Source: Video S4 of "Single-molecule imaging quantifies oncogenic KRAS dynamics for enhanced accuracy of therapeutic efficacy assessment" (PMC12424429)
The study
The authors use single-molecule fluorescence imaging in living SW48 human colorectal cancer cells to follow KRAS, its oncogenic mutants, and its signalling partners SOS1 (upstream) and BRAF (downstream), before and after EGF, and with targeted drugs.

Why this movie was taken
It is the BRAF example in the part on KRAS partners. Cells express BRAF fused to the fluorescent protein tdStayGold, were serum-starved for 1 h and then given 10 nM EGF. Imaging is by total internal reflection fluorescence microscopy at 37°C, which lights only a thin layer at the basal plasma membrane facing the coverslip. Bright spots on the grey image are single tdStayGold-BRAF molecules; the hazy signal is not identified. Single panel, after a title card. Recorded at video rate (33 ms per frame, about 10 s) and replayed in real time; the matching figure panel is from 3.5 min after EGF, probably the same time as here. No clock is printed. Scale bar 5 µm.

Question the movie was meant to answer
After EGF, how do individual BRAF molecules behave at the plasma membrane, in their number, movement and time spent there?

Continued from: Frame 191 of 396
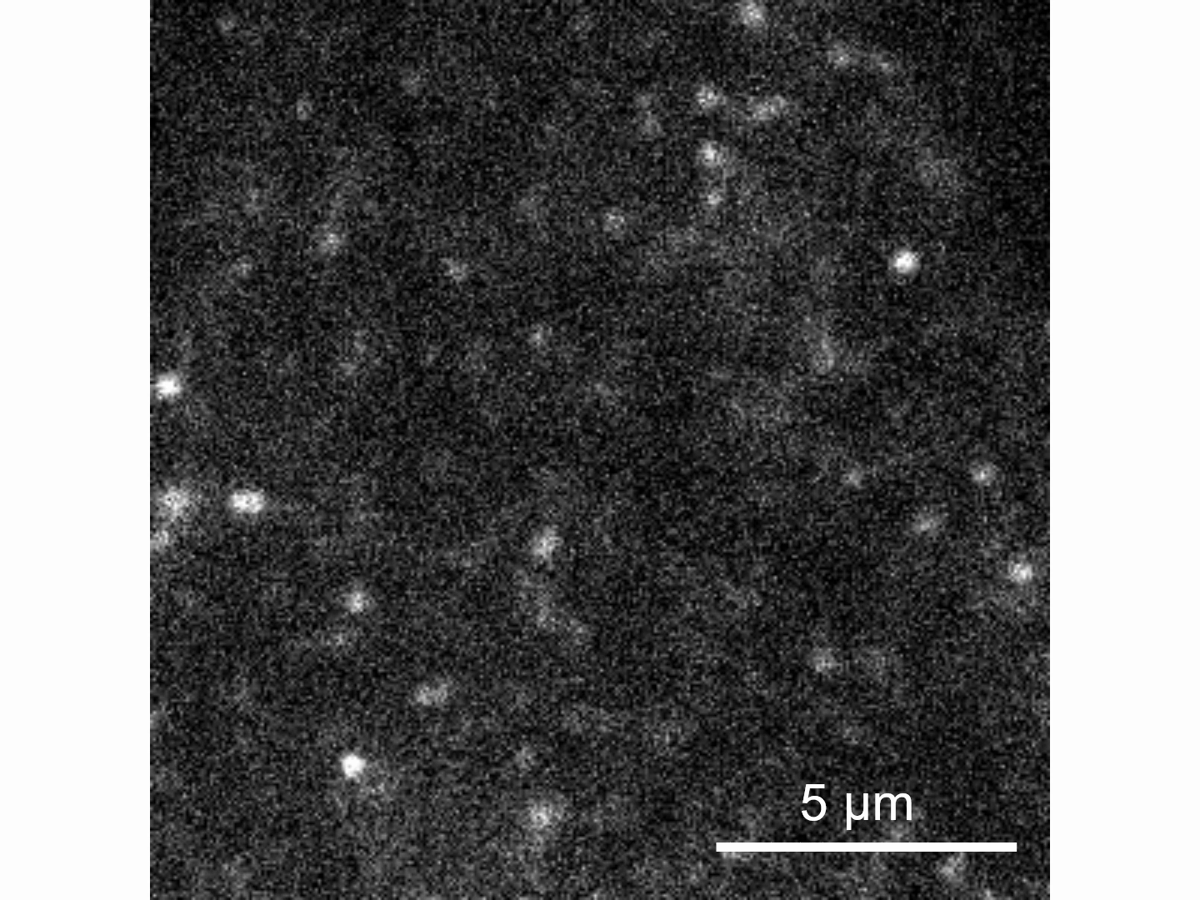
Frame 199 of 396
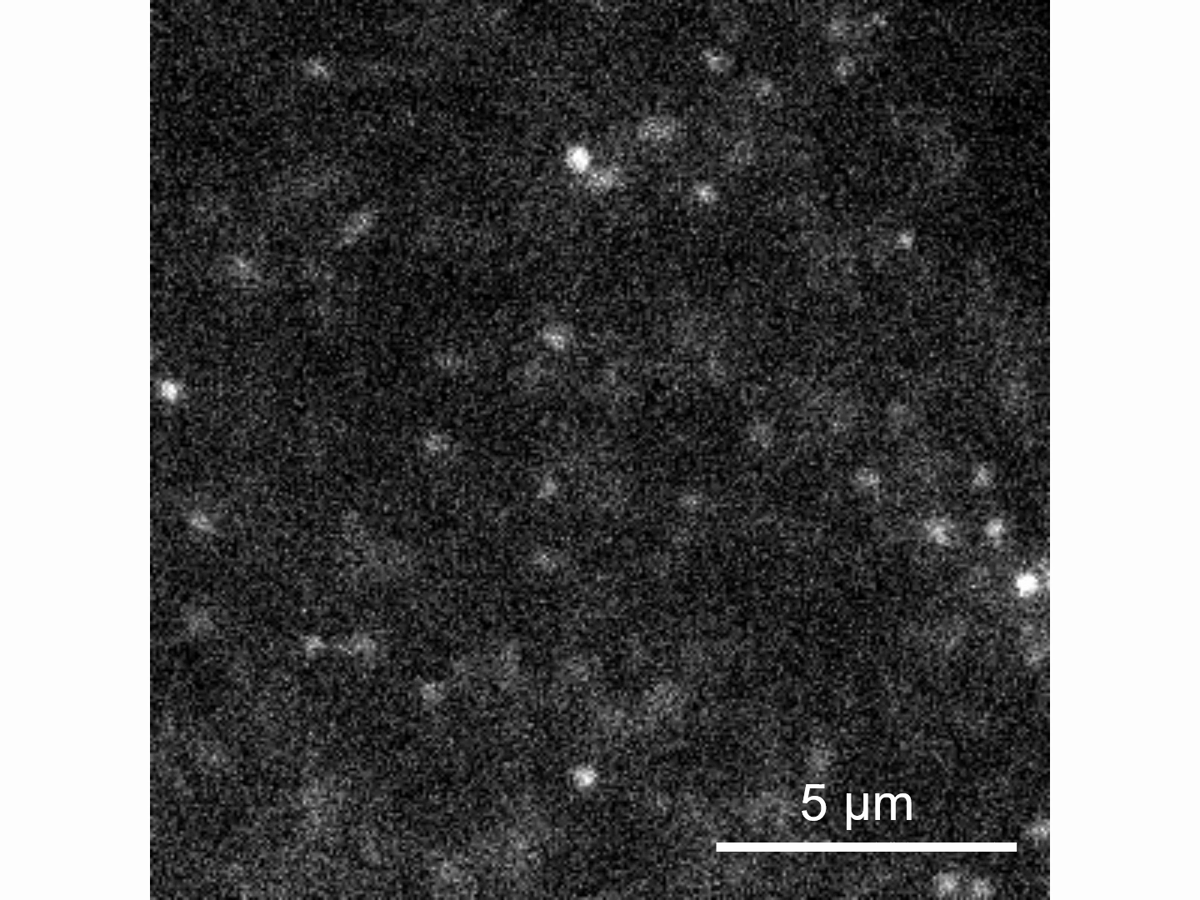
BRAF capture and loss still offset each other over about 0.26 s, while individual molecules loosen from their sites. On the left, the double-lobed BRAF signal becomes compact by the next frame, so the companion I suggested was at most a passing contact, or motion during the exposure. This BRAF then holds still for about 0.1 s before dimming sharply. A faint spot next appears beside the site and shifts about 0.6 to 0.8 µm outward, as if BRAF had left an anchor or partner while still carried by KRAS; replacement by another BRAF is possible.

Toward the upper right, a still BRAF dims and shifts about 0.35 µm without leaving. The bright one at lower left is lost after fading over about 0.1 s, by release or bleaching, whereas those at the left and right edges remain nearly fixed.

New capture balances this: near the upper centre, a BRAF arrives and brightens over about 0.1 s, with a dimmer neighbour coming to about 0.5 µm, not necessarily a partner.

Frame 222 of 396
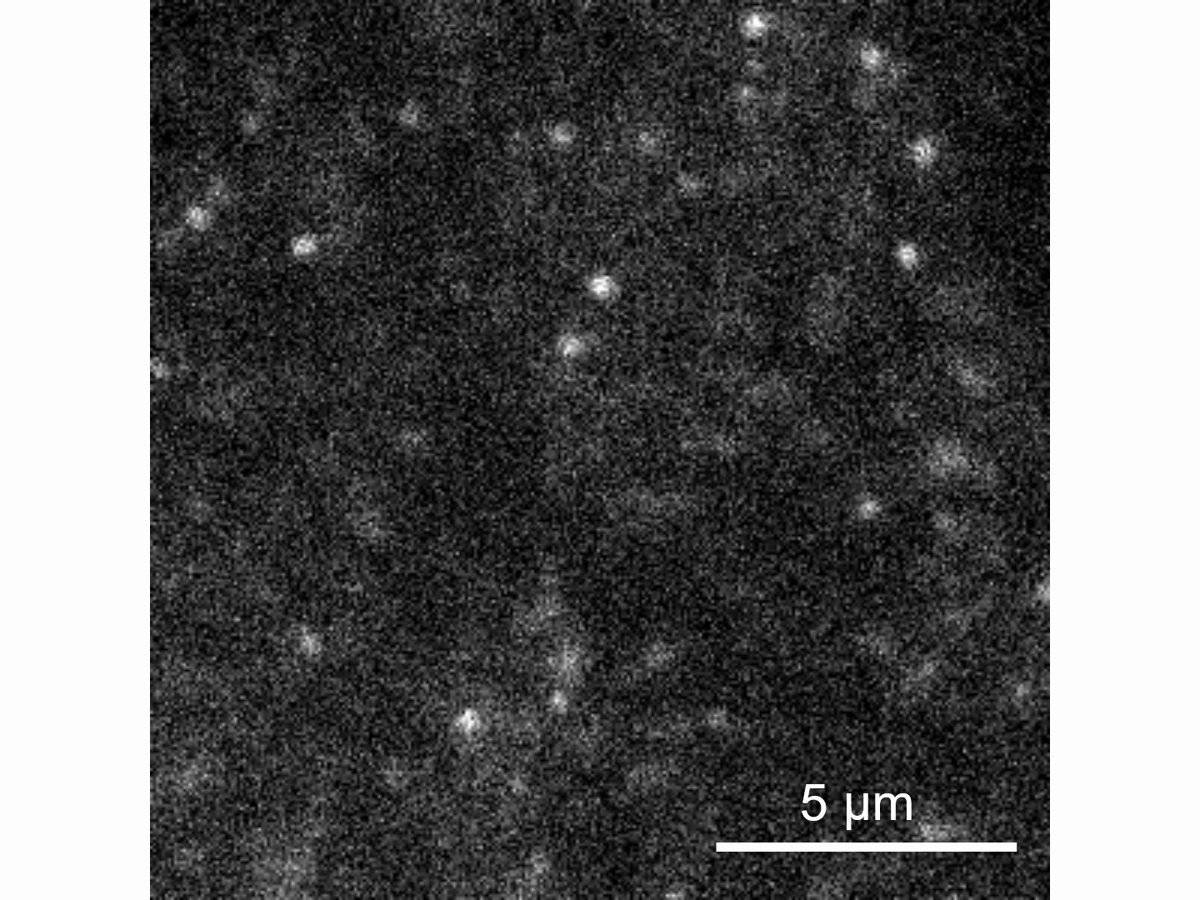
BRAF release outpaces capture locally near the right edge, although membrane density changes little elsewhere over this 0.76 s. Four bright BRAFs gathered there early drop to two, then to one clear molecule and a faint neighbour. Their losses are staggered, which fits independent release, or bleaching, better than one assembly breaking up. One of them holds its site for about 0.6 s before dimming, while its neighbour stays near 1 µm away without merging. The right-edge BRAF I called nearly fixed lasts about 0.4 s more, then leaves its site within 0.1 s.

The bright left-edge BRAF, visible since the first membrane view, drops to about half its brightness within 0.1 s near the end without leaving its place. Bleaching of one of the two StayGold units in its tag fits best, although loss of a BRAF partner would look the same.

Anchoring elsewhere also lasts. The still BRAF at lower left keeps its site, and toward the upper right a BRAF keeps its place throughout and brightens sharply early on, perhaps through partner binding or a shift in depth. At the lower centre, one brightens in place, then is lost within 0.1 s beside diffuse signal that could be fast-moving or cytosolic BRAF. New captures offset these losses: a BRAF at lower left settles and remains for about 0.5 s.

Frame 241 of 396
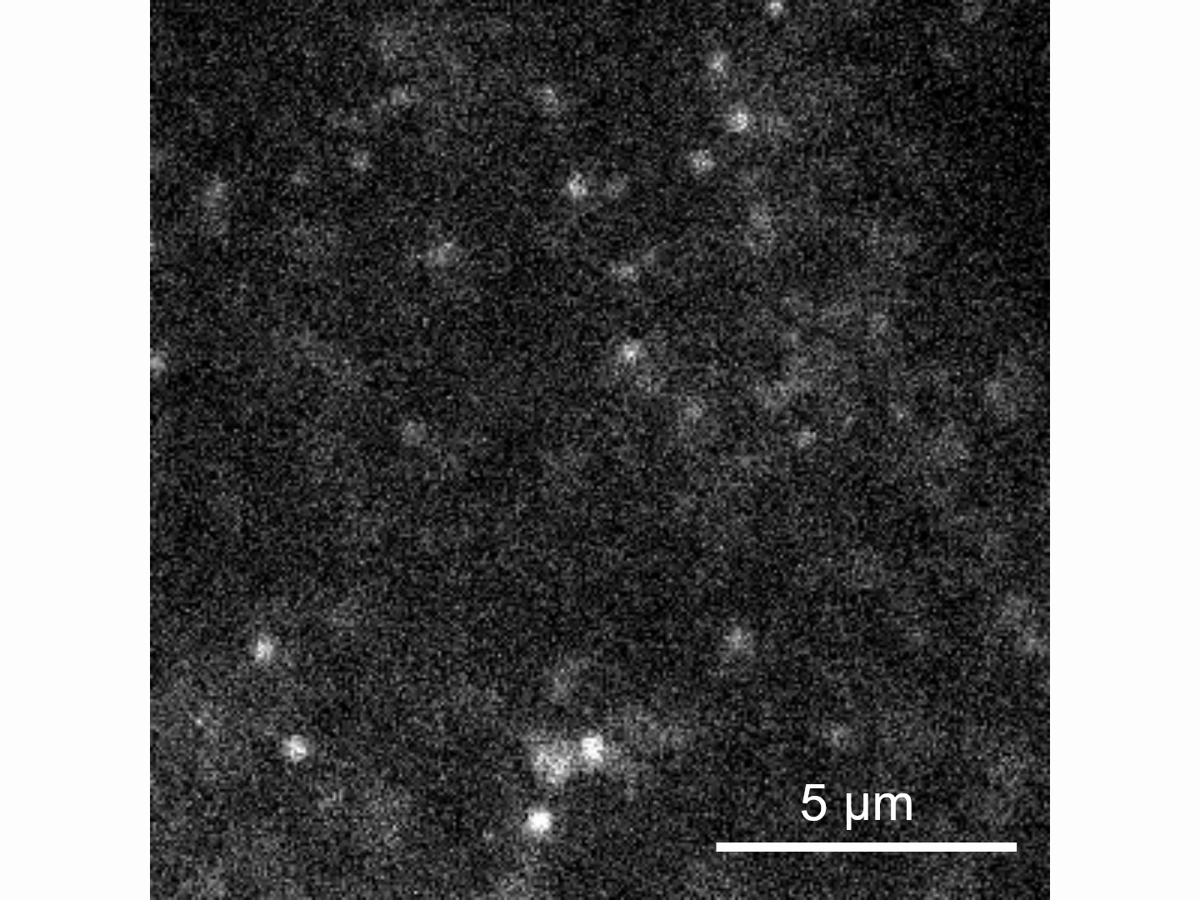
Some BRAF molecules stay at the membrane long enough here to reveal slow lateral movement, while loss slightly outruns capture around them over 0.63 s: on average, about a quarter fewer BRAFs are clearly visible than in the previous interval. One BRAF near the centre probably persists throughout and shifts about 1 µm, as expected if mobile KRAS or lipid carries it. Its upper neighbour, about 0.9 to 1.1 µm away, holds its site for 0.3 s and is then lost, with no merger. A faint spot left nearby could be the same BRAF moving off, or a new arrival.

The still BRAF at lower left finally leaves its site within one frame, about 0.1 s into the interval. It had held that site, apart from brief dark frames, for about 4.4 s. A dimmer, blurred signal lingers roughly 0.2 to 0.3 µm away for about 0.3 s, as if BRAF had slipped its anchor before release.

At the lower centre, another BRAF also moves about 1 µm in small steps. By the end a broader BRAF signal appears about 0.7 µm away and a third brightens just below over about 0.2 s, compatible with a KRAS-rich patch, though chance clustering would look similar.

Toward the upper right, the bright BRAFs, including the long-held one, leave their sites within 0.1 s. The dimmed left-edge BRAF stays put, supporting firmer anchoring.

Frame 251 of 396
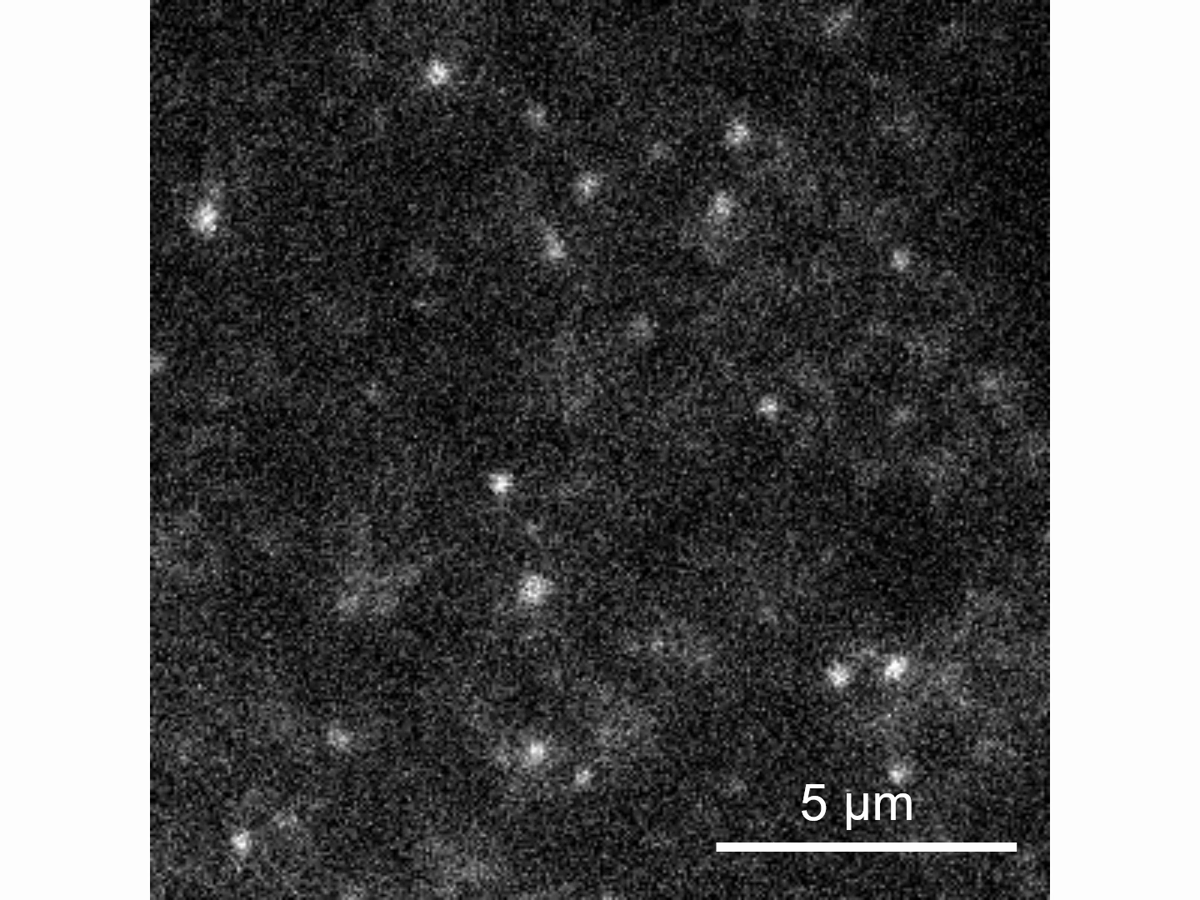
BRAF turnover is quick over this 0.33 s, yet density changes little because new captures replace the losses. Near the lower right edge, a bright BRAF appears within the first 0.07 s and shifts about 0.6 µm. Its signal then elongates and resolves into two BRAFs, about 0.7 µm and then 1 µm apart. Each is roughly as bright as the original, so a second BRAF passing or being captured alongside fits at least as well as a dimer splitting.

At the lower centre, all three clustered BRAFs leave their sites within 0.07 s. Such near-simultaneous loss could be coincidental release or a local lift of the membrane out of the illuminated layer. BRAF later reappears within about 1 µm, so a KRAS-rich patch remains possible but unproven.

Two BRAFs at lower left hold still for about 0.17 s, then both are gone by the next view. The left-edge BRAF remains anchored, while captures near the centre and on the left restore the numbers.

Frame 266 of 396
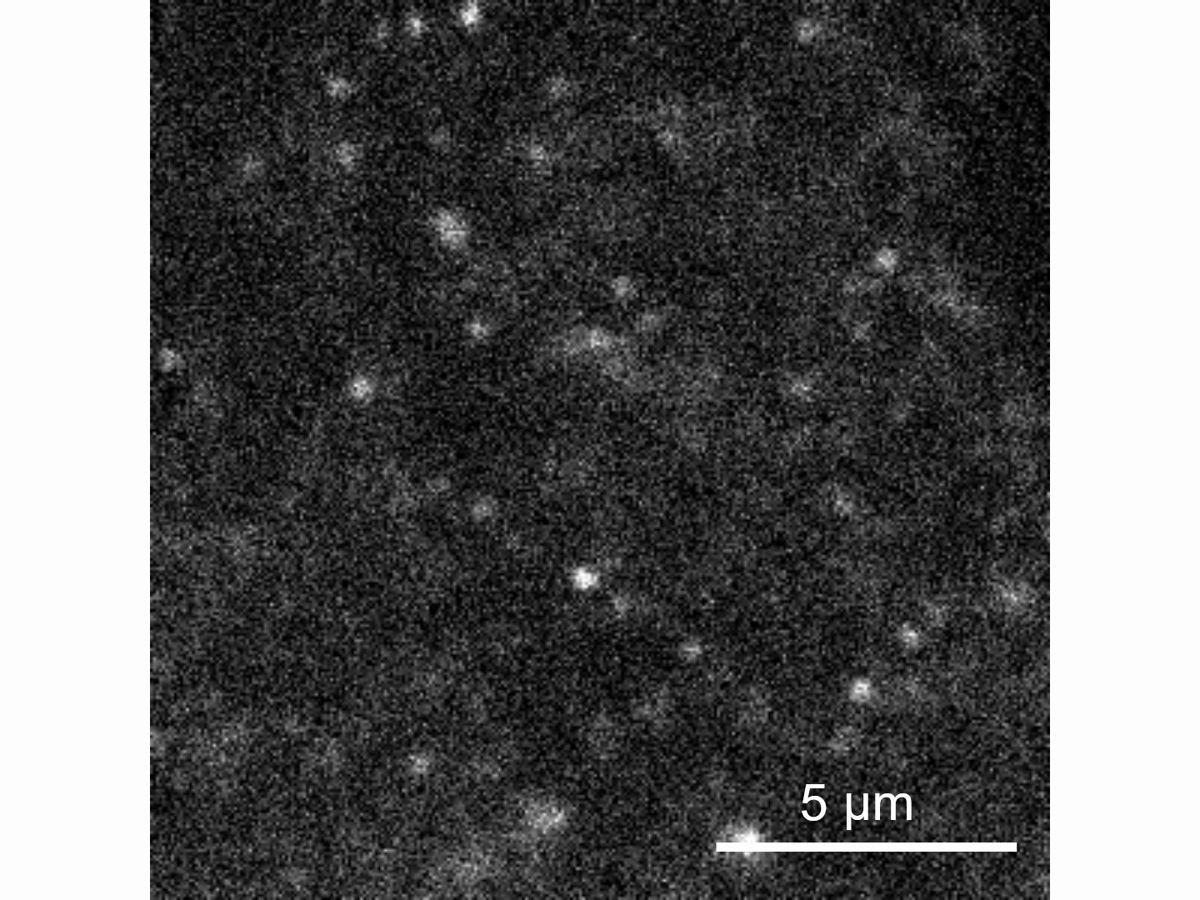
The right-hand BRAF pair now gives one of the longer tracks: both molecules probably persist for the full 0.5 s, staying about 0.9 to 1.2 µm apart. They drift by only a few tenths of a micrometre and keep flickering in relative brightness, as expected for two separate BRAFs held by slow membrane partners. They never rejoin, so nothing here supports a lasting dimer. A third, dimmer BRAF lies about 1.5 µm away for much of the interval before its site empties.

Toward the upper left, a bright BRAF travels about 1 µm over the first 0.27 s, then disappears within 0.07 s. It probably rode with KRAS before release, although bleaching is possible. The left-edge BRAF still moves little, so mobile and anchored states coexist.

A central BRAF holds still, then smears and is lost by 0.27 s. At the lower centre, BRAF comes and goes repeatedly within about 1 µm, compatible with local recapture but also with independent arrivals.

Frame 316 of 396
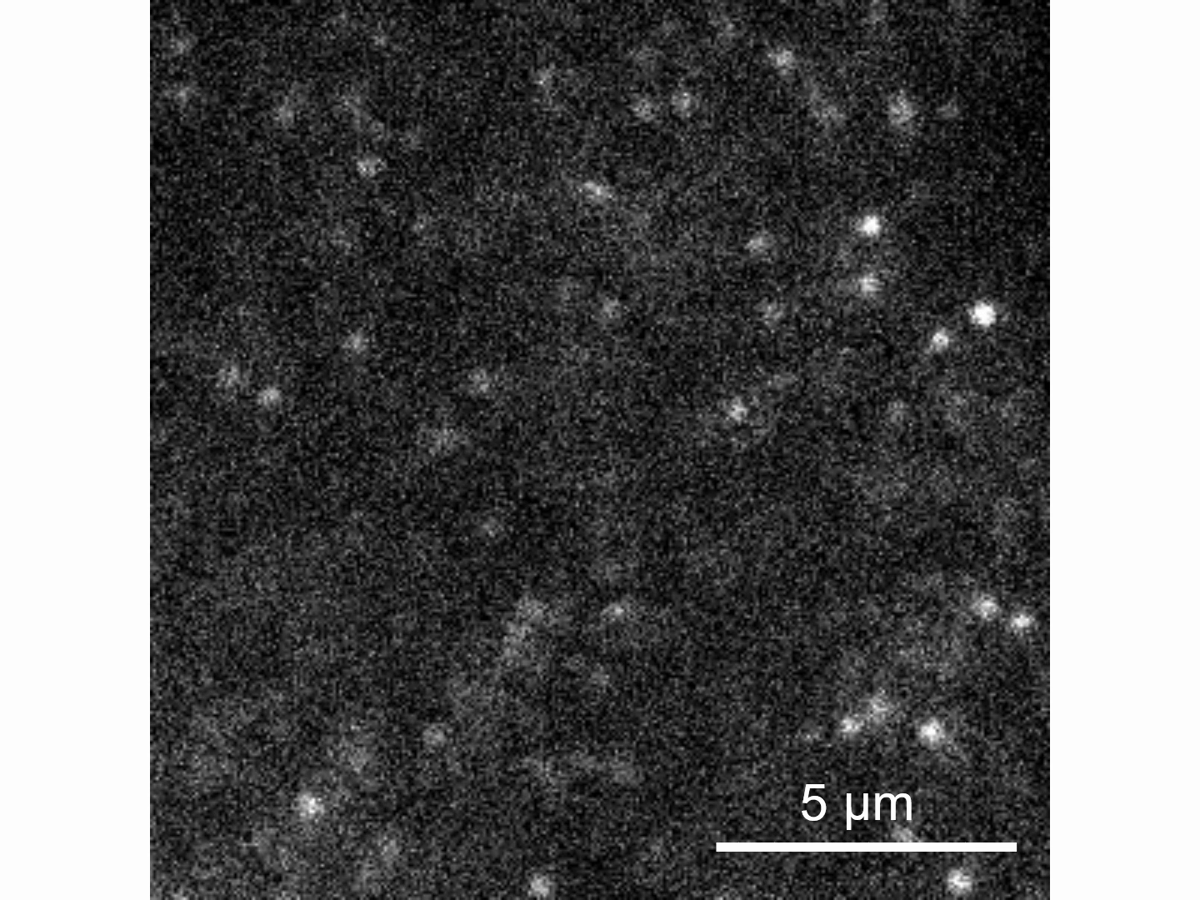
BRAF shows its most sustained moving track so far while the pool around it turns over. The brighter of the lower-right pair is probably one molecule for the full 1.65 s, usually bright and moving about 0.1 to 0.5 µm between views 0.27 s apart, ending roughly 1.4 µm from where it began. Such small steps suggest slow diffusion, perhaps with KRAS plus lipid or other partners, although an unseen replacement during brief dim moments is possible.

Its companion is absent from some views and reappears 0.7 to 1.1 µm away, and two BRAFs lie nearby at the end. Changing neighbours again argue against a lasting dimer.

Several BRAFs collect toward the upper right, where one bright molecule stays nearly fixed for about 0.27 s. The next bright BRAF is 2.3 µm away, probably a separate capture. Local KRAS-GTP enrichment could favour such gathering, but so could chance.

Elsewhere, the bright central BRAF is lost within 0.27 s. The left-edge BRAF leaves its site after about 0.3 s, so even its anchoring is reversible. It is probably not released: a faint signal of similar brightness wanders about 1.1 µm inward over the next 0.7 s, then settles at a new site on the left, where BRAF signal, briefly interrupted, is still present at the end.

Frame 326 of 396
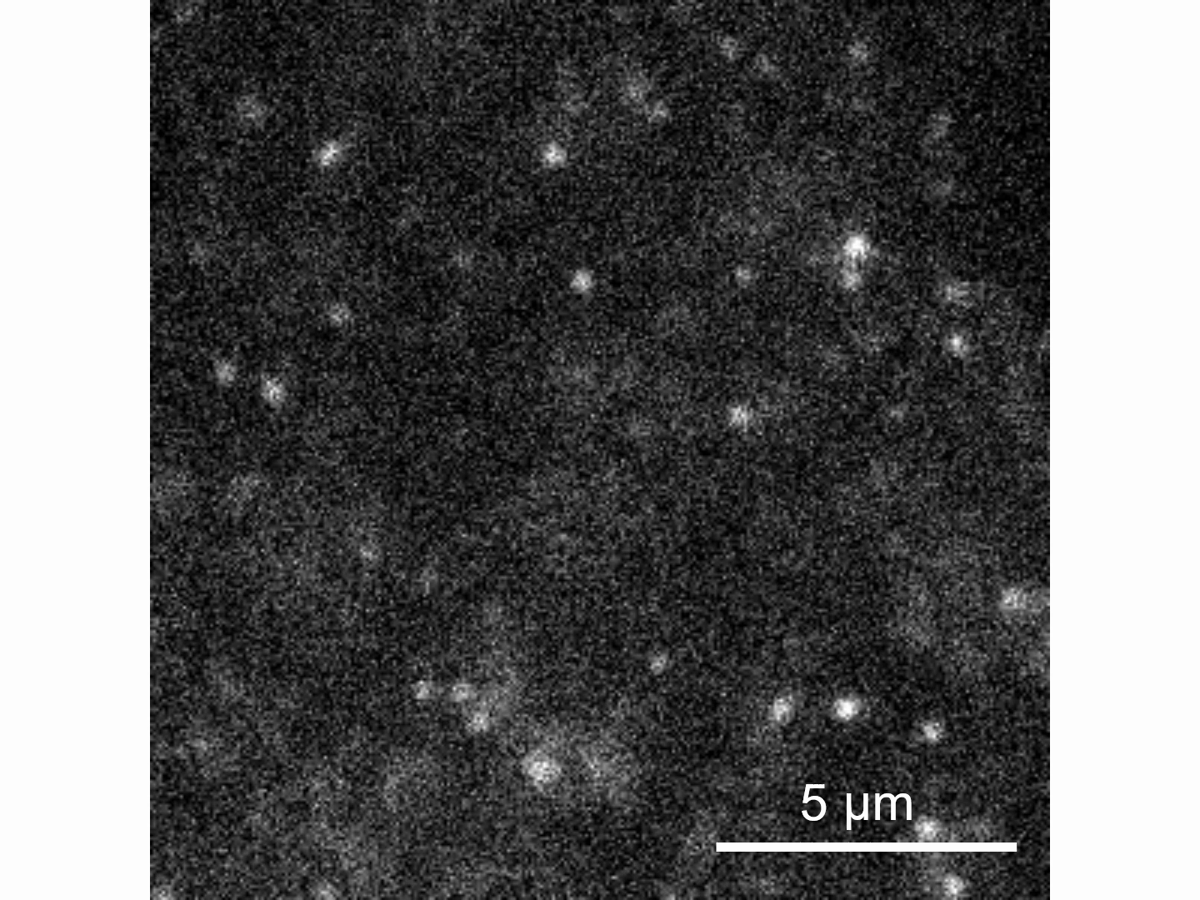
Several BRAFs hold the basal membrane for this whole 0.33 s while capture rebuilds a cluster around others. The lower-right BRAF followed earlier, if still the same molecule, now stays within about 0.1 µm, whereas before it drifted a few tenths of a micrometre over similar times. It has probably entered an anchored phase, perhaps with extra lipid or scaffold contacts. Others right of centre and on the left also barely move.

Toward the upper right, two BRAFs approach from 1 µm to roughly 0.6 µm within about 0.1 s, then stay close without clearly merging. A shared membrane patch would explain this without dimerisation.

At the lower centre, a compact BRAF gives way in the next view to a streak about 1.5 µm long, then disappears. This may be BRAF moving fast along the membrane or just beneath it as it is released. Nearby, one BRAF settles for about 0.17 s, others appear beside it, and four lie within about 2 µm by the end, again compatible with local KRAS-GTP enrichment or chance. At lower left, a bright BRAF is lost within 0.1 s.

